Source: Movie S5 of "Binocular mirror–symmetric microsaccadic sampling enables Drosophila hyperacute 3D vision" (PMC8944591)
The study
The authors record how photoreceptors inside the compound eyes of living, head-fixed adult Drosophila melanogaster move when light changes. They use synchrotron X-ray imaging, high-speed optical imaging of the rhabdomeres (the light-sensitive parts), and modelling.

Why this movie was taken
The paper cites Movie S5 for photoreceptor movements in fully light-adapted eyes. It appears to be an edited presentation with still or slowly changing frames, not one continuous recording. The first frame shows a drawing of an instrument set-up with a purple beam, probably the X-ray imaging rig. The last frame is a dimmed graph: yellow box, 'Contrast +1' (brightening); teal box, 'Contrast -1' (darkening); each pulse lasts 100 ms, with the stimulus drawn below. Thin grey lines are probably single responses and the thick line their mean; vertical scale bar 0.5 deg. Genotype, sections between these frames and real frame timing are not stated.

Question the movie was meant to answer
How, if at all, do photoreceptors in a light-adapted eye move when light brightens or darkens, in what direction and with what time course?

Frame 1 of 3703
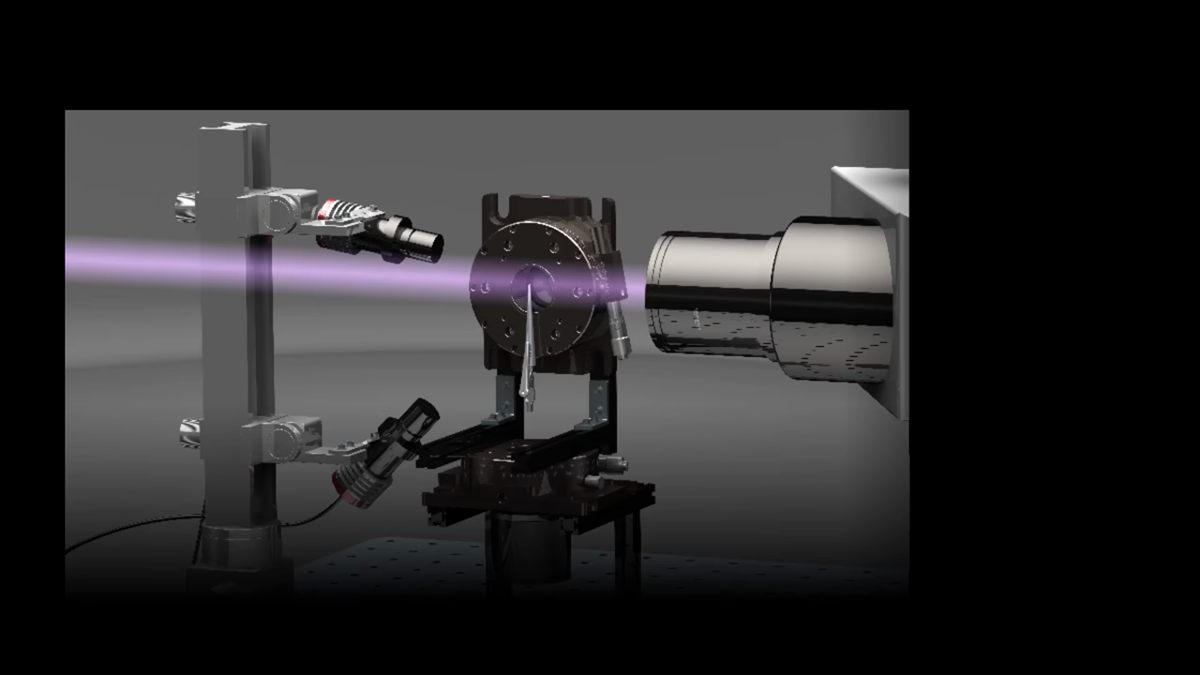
The system is the compound eye of a living adult fruit fly. Each of its several hundred ommatidia has a lens above eight photoreceptors, R1-R8, each carrying a rhabdomere, a rod of packed microvilli loaded with rhodopsin. From other work, light-activated rhodopsin acts through Gq to switch on phospholipase C, which cleaves the membrane lipid PIP2 and releases protons, opening TRP and TRPL channels. PIP2 loss is thought to shrink the microvilli, so the cell twitches as it signals (PMC8894348). Because the rhabdomere tips sit near the lens's focal plane, a sub-micrometre sideways shift would swing the cell's receptive field by a fraction of a degree or more.

The experiment asks whether this mechanism still works in a light-adapted eye, where many microvilli are already in use or recovering, and whether darkening lets the cells relax back the opposite way.

No eye tissue is visible yet, so this frame shows neither adaptation state nor movement. The drawing matches an optical rig rather than an X-ray one: a slender central holder, presumably the fly's mount, stands on rotation stages before a microscope-like barrel. In such rigs, infrared light that flies cannot see images the rhabdomeres from behind while ultraviolet or green light drives the photoreceptors (PMC8894348), so the beam is probably the stimulus.

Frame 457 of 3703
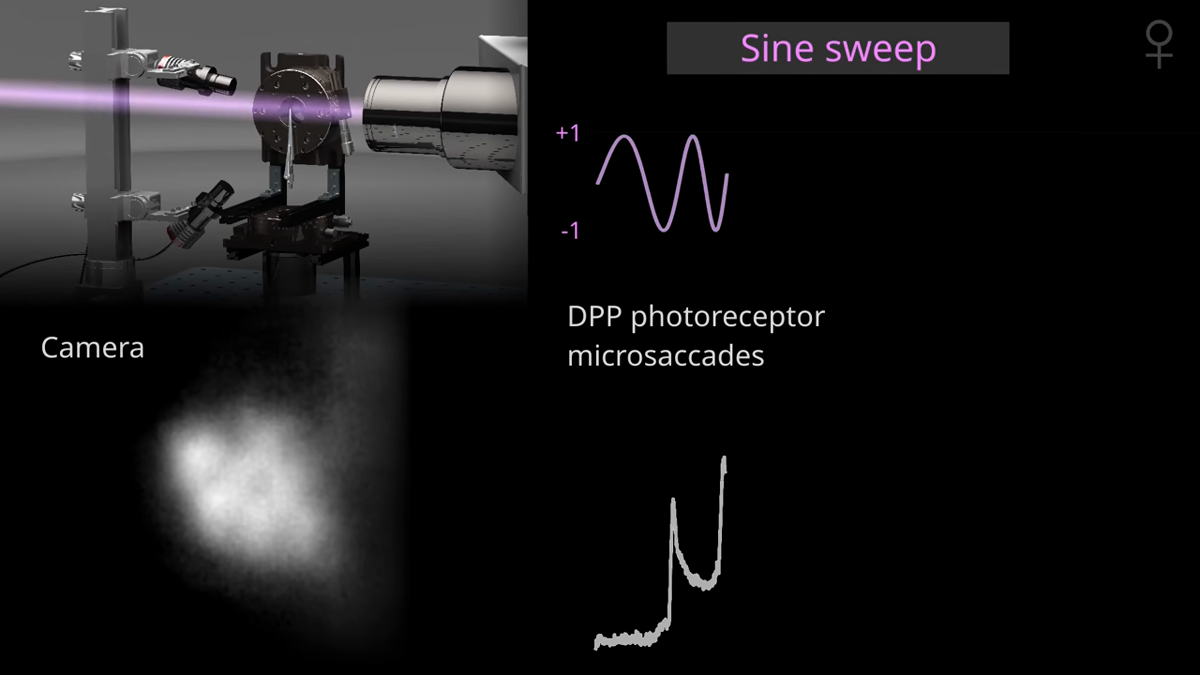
The photoreceptors of this female fly now twitch when light returns after a dark phase, and not simply in proportion to brightness. The displacement trace stays flat through the first brightening from mid-level, creeps up near the first trough, then jumps early in the next rise. It peaks before the light does, sags while brightness is still climbing, and jumps higher after the second trough. Darkening may let microvilli recover from refractoriness, so returning photons activate many together. The sag suggests fast adaptation plus elastic recoil; incomplete return suggests relaxation slower than the cycle.

The camera shows the deep pseudopupil (DPP), superimposed virtual images of rhabdomeres from neighbouring ommatidia, so the trace pools many cells. The pseudopupil itself is blurred but moves with the trace, mostly along one axis, so the twitches are real shifts of the rhabdomere image. The trace has no scale yet, and the camera view is not labelled with the eye's axes.

The drawn beam brightens and dims with the sinusoid, so it represents the light stimulus.

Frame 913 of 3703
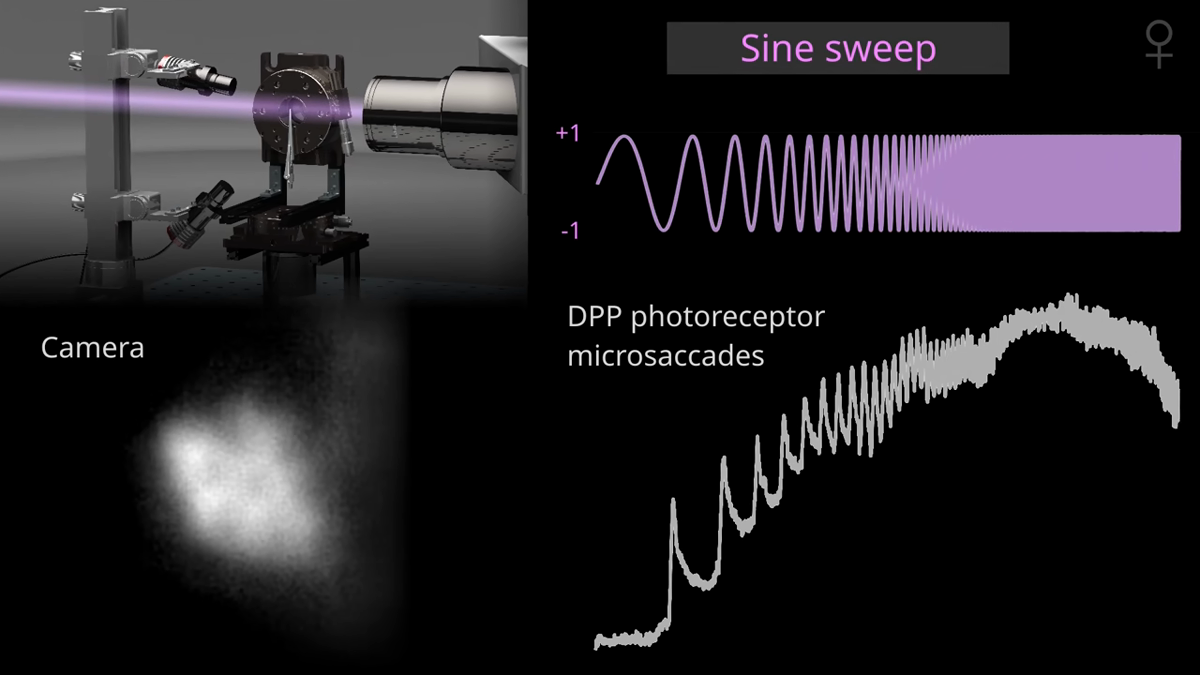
The photoreceptors twitch with each cycle as the flicker speeds up, until their mechanics can no longer follow. Sharp jumps with slow sags become more symmetrical swings, still more than half the size of the first twitches. The swings then shrink and merge into a thick band, as expected of a mechanical low-pass filter. Probably PIP2 is still being cleaved, but microvillar shrinkage and elastic recoil no longer complete within one cycle.

Beneath the twitches, the mean position climbs, rises again once the swings have largely faded, then falls late. Mean light should stay roughly constant, so contraction simply accumulating does not explain the reversal. Slow adaptation, retinal muscle activity known from other work, or drift of the fly could contribute; the trace cannot separate them.

Correction: the mid-speed swings reverse quickly, so slow elastic relaxation alone is a weaker explanation for the incomplete return; a separate slow shift may contribute.

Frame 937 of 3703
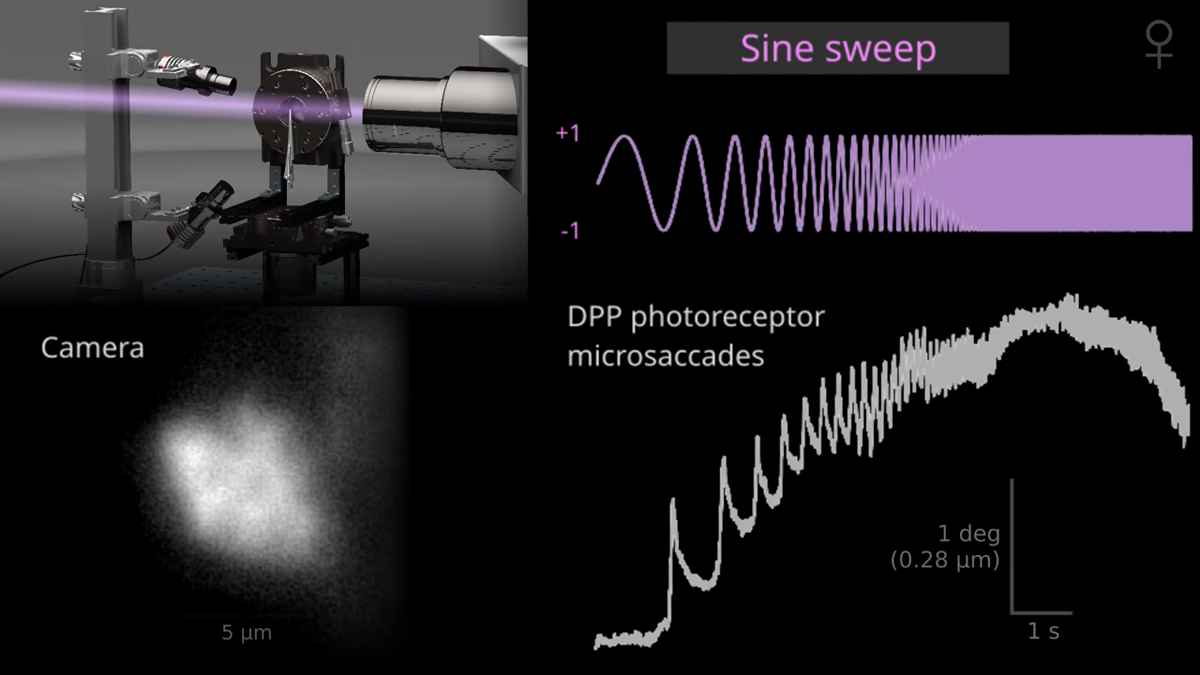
The sweep ends with the photoreceptors still sliding back, and the scale bars now let their movement be measured. The first large twitch shifts the rhabdomeres by about 1 degree, or roughly 0.28 µm, with most of the jump inside about 0.1 s. About two thirds of it is lost over the next half second, so activation is several times faster than recoil, as expected if PIP2 cleavage drives the shrinkage and slower elastic and adaptive processes undo it. A twitch this size is around a fifth of the fly's interommatidial angle (about 5 degrees, from other work).

The cells still follow each cycle with swings of about 0.65 degrees near 5 Hz and about 0.45 degrees at 9-10 Hz. If the sweep keeps accelerating at the same rate, the swings merge into a band at roughly 12-16 Hz and the band narrows by about 20-25 Hz, which puts an approximate limit on the mechanics.

The underlying climb reaches about 2.5 degrees, larger than any twitch, and the final fall takes back about 0.8 degrees in 2 s. In the pseudopupil image this slow shift runs about 20 degrees off the twitch axis, so it is not just the twitch accumulating. Muscle action or head drift therefore remain as likely as anything inside the photoreceptors. The eye's own axes are still not given.

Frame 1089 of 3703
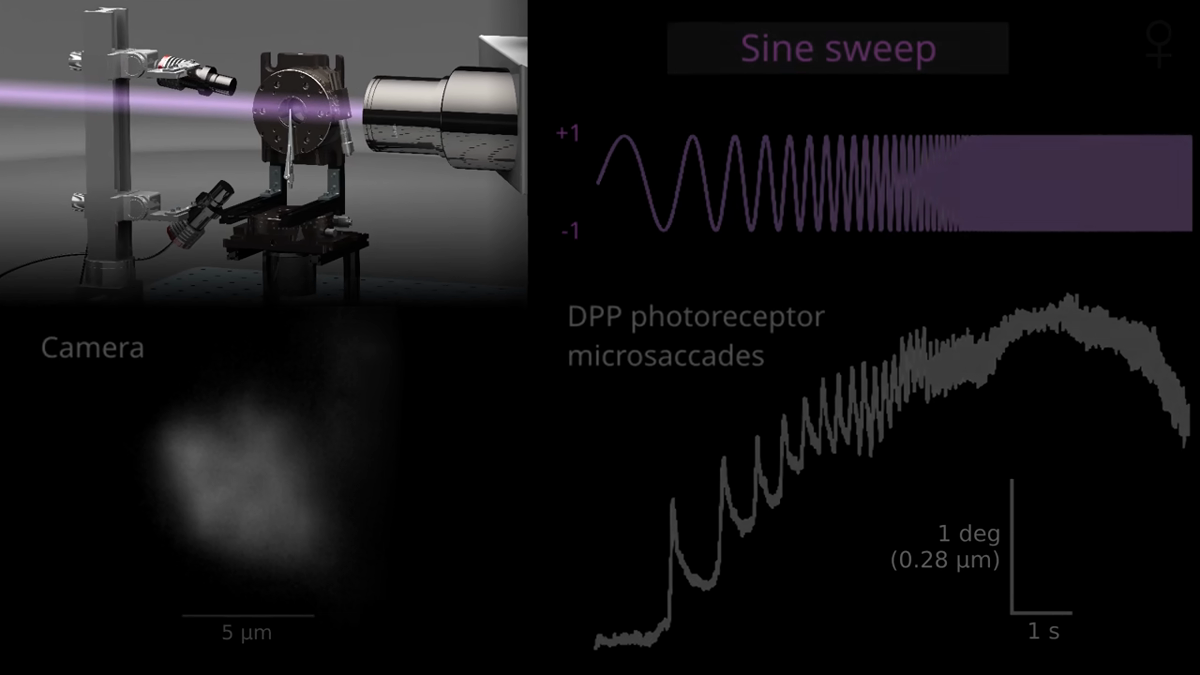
The photoreceptors make no new movement here. The finished response is held and then faded out, so the dimming is editing rather than darkness reaching the eye.

The completed 5 µm bar lets the pseudopupil image check the trace. The glow is roughly 7 µm across, and the first rhabdomere twitch of about 0.28 µm is only around 4% of that width, so it is easy to miss by eye. During the sweep, however, the whole pseudopupil moved by up to about 0.6 µm, close to the roughly 0.7 µm that the trace reports for the full climb, and the individual twitches appeared in it too. Such small shifts matter because each lens converts them into degrees of visual angle.

Correction: simple low-pass filtering does not explain the whole fast end of the sweep, because the trace narrows to about 0.2 degrees near its peak and then widens to roughly 0.3-0.4 degrees during the fall. Tracking noise, vibration or fly movement could add this width, so it is not evidence that the photoreceptors regained their twitch.

A sinusoid also mixes brightening and darkening; separate steps would isolate each.

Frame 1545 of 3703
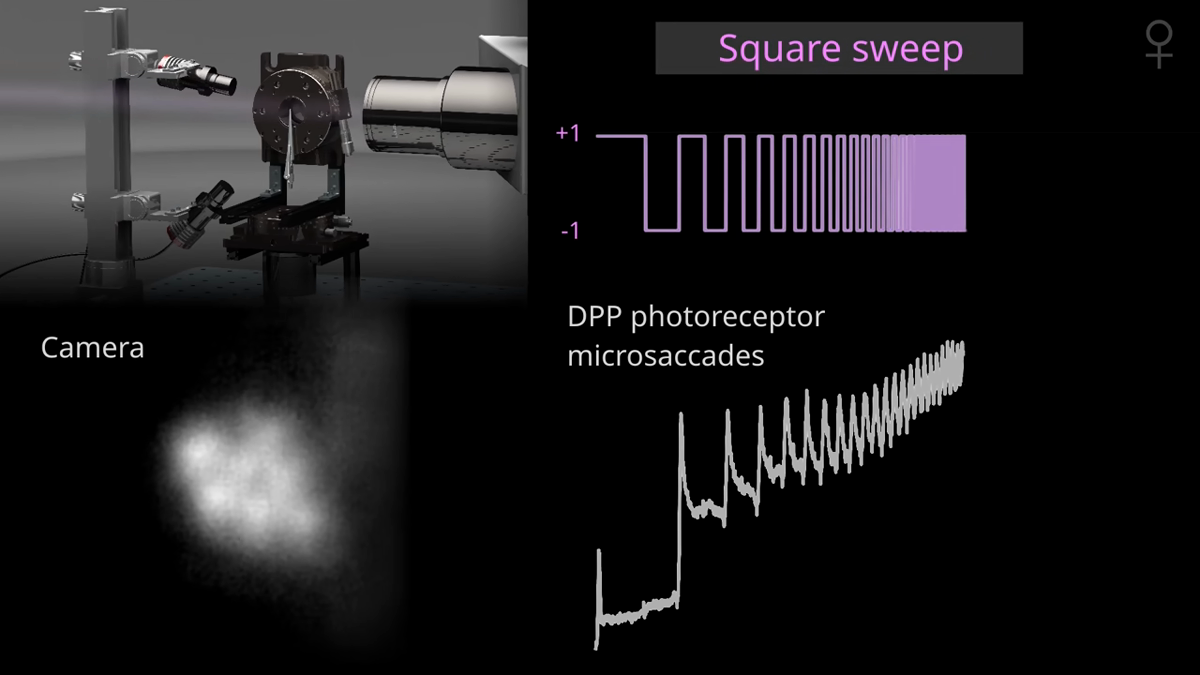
The photoreceptors respond strongly to the speed of brightening. The opening step to bright triggers an immediate twitch with no dark phase drawn before it, whereas the sine sweep's slow first rise from mid-level produced almost none. Abrupt photon arrival probably activates many microvilli together, before adaptation can catch up.

The twitch then collapses while light stays high, so its decay does not need darkening; fast adaptation of the PIP2-cleaving cascade plus elastic recoil is likely. The first darkening brings no clear reverse movement, only slow creep. The next brightening produces a jump nearly twice as large, as a bigger contrast step, recovery in the dark, or both would predict.

As flicker speeds up, twitches become small, symmetrical ripples, below a quarter of the largest jump, on a rising mean.

Correction: dark recovery may enlarge twitches but looks less essential than I suggested, and a climb recurring in both sweeps makes random head drift less likely, though stimulus-linked muscle action remains possible.

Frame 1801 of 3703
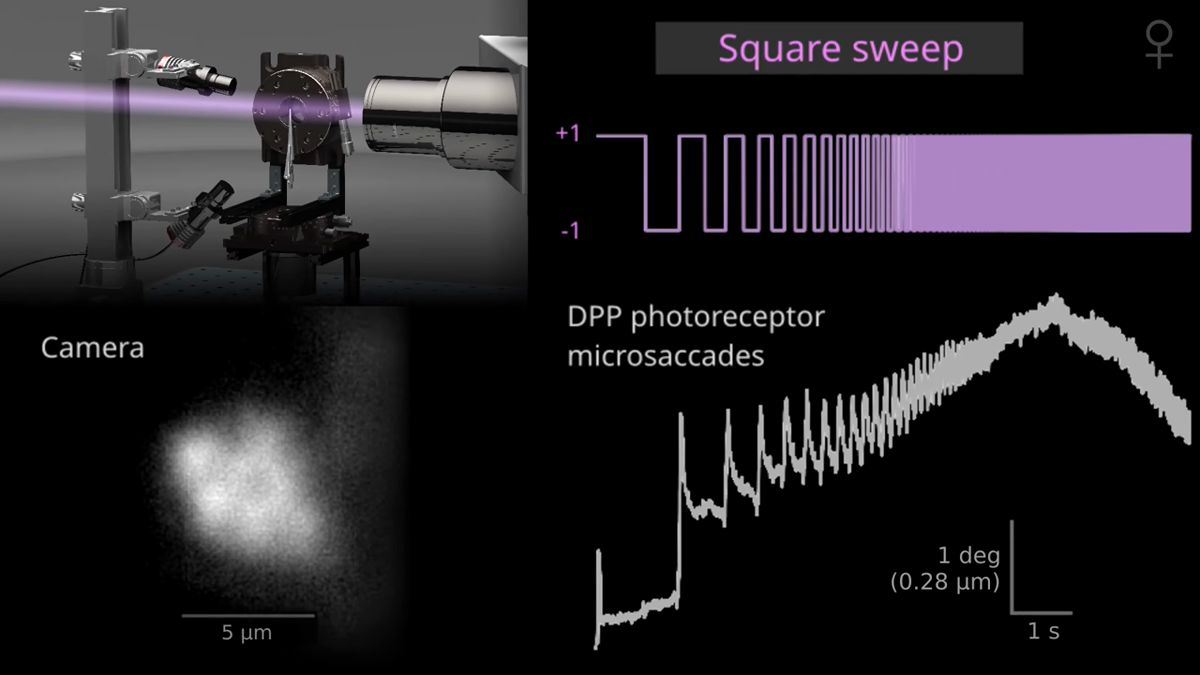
The photoreceptors stop following the flicker individually, but their mean position climbs for about another second before turning back. The ripples shrink into a band about 0.25 degrees wide, and the position peaks about 3.7 degrees (1 µm) above its start, roughly 7.5 s into the sweep. It then loses about 1.4 degrees in the last 2 s, while the flicker continues. The largest single jump was about 2 degrees, twice the opening twitch.

One possible explanation is rectification: brightening contracts the cells more strongly than darkening releases them, so flicker ratchets the mean upward. But the pseudopupil image drifts along a line roughly 15-20 degrees off the twitch axis, as it did in the sine sweep, whereas a ratcheted twitch should stay on its own axis. Phototransduction may still follow flicker too fast for the mechanics; once it also fuses, adaptation and recoil could take over. Stimulus-linked muscle action fits too.

Correction: head drift is no longer as likely as I first suggested, because the sine sweep also reversed about 2 s before its end. The band again widens during the fall without resolvable twitches, so recovered responses are not shown.

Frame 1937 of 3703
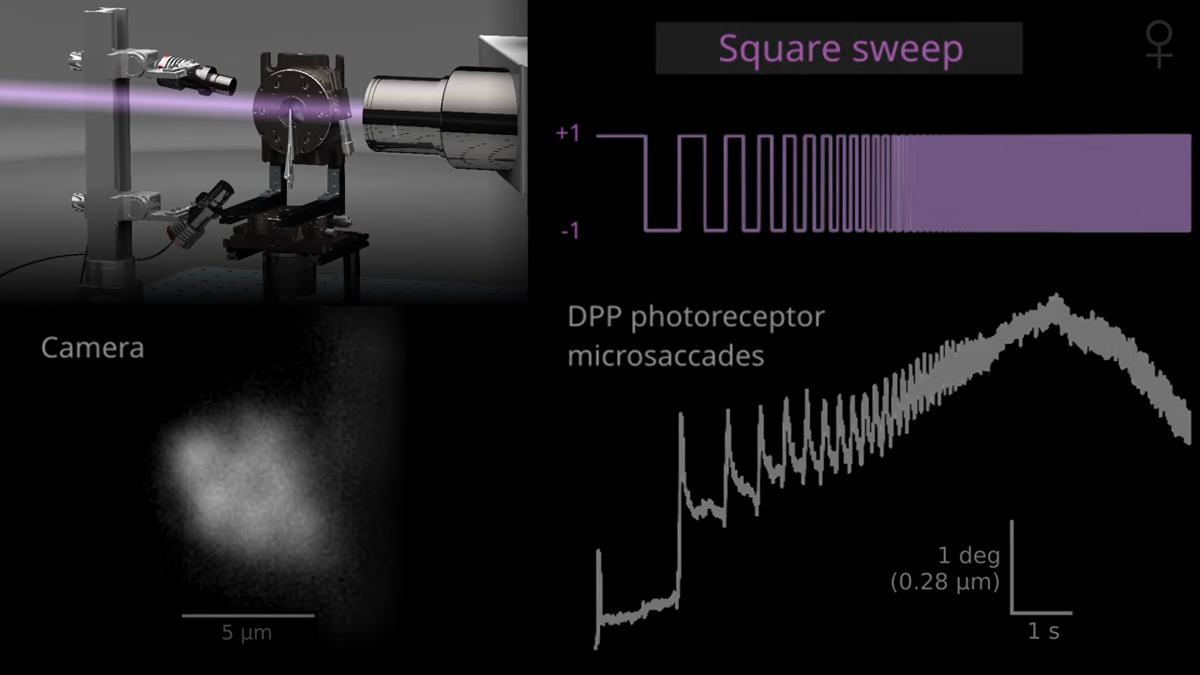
The photoreceptors make no new movement here: the finished response is held and then faded, so the dimming is not a darkening response.

The completed trace does help separate two processes. During the first 3 s or so after the largest jump, the twitch peaks stay within about 0.3 degrees of one another, while the troughs between them climb by roughly twice as much. Shorter intervals probably leave each contraction less time to decay, so twitches start from a more contracted state and gain less. The mean position later rises about 1 degree above those early peaks, after the twitches have shrunk. A second, slower displacement, from the photoreceptors or retinal muscle, therefore probably adds to the fast one.

Correction: my rectification idea may explain the rising troughs, but it is a weaker explanation for the late climb, because the early peaks scarcely ratcheted upward.

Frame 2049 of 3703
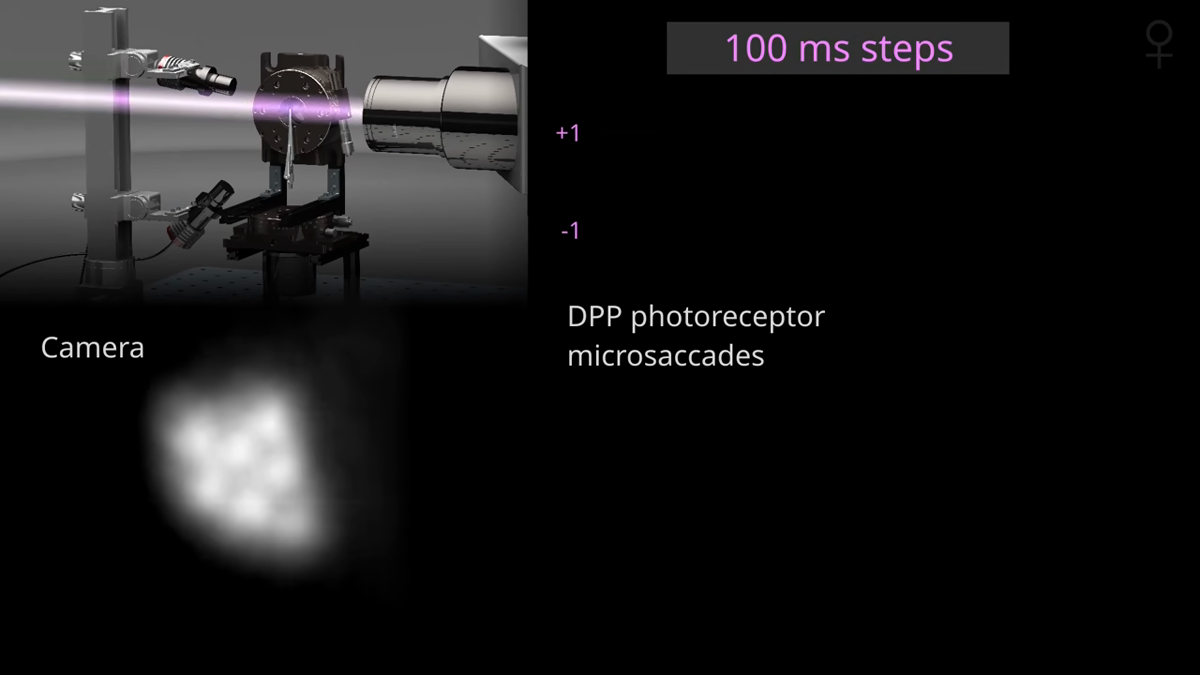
The photoreceptors show no measured movement yet, because the trace for the new 100 ms step test is still empty. Their arrangement is now clear, though: the pseudopupil resolves into about seven spots, matching the asymmetric trapezoid of R1-R6 rhabdomeres around the stacked R7/R8. In other work this layout lets each rhabdomere in an ommatidium sample a different direction, so a shared sideways twitch would shift all seven receptive fields together. The smoother, brighter image may be an average of repeats or come from another eye or display setting, so it does not show a change in the cells.

A 100 ms pulse is well matched to the mechanism. The sine sweep's first large twitch made most of its jump in that time but took about half a second to lose most of it, so recoil should outlast a brightening pulse. A dark pulse will test whether the cells actively reverse or merely relax.

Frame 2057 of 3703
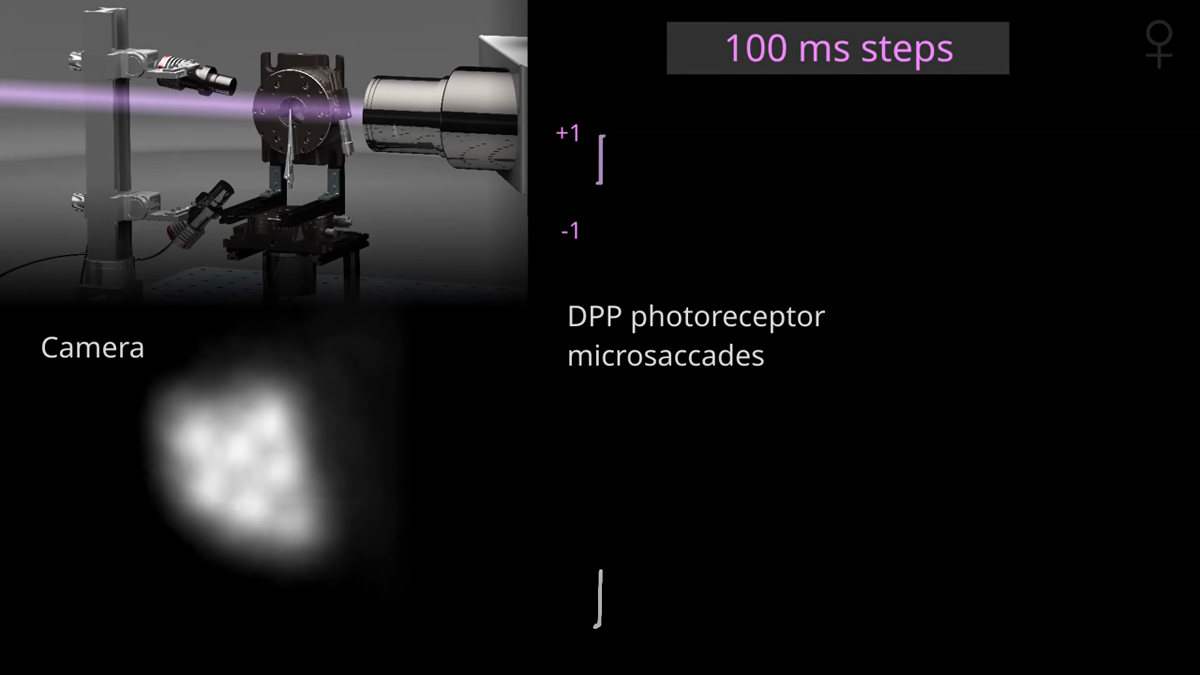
The photoreceptors twitch almost as soon as the light steps up from mid-level to +1. The displacement trace makes a steep, uninterrupted rise in the same direction as the earlier brightening twitches. It has no visible peak or recoil yet, so the drawn response covers only the contraction phase. The rise nearly coincides with the step, and any latency is too short to read on this compressed time axis. A fast start fits PIP2 cleavage shrinking many microvilli together.

No dark phase is drawn before the step. The sine sweep's slow first rise from the same level produced almost no movement, so this supports abrupt photon arrival as the stronger trigger, although the lighting before the trace is unknown. The pseudopupil spots have barely moved in the images available around this moment, but so brief a twitch could fall between them. The trace has no scale here, so its size cannot be compared.

Correction: the drawn beam dims while the trace shows brightening, so it is not a reliable guide to fine stimulus timing.

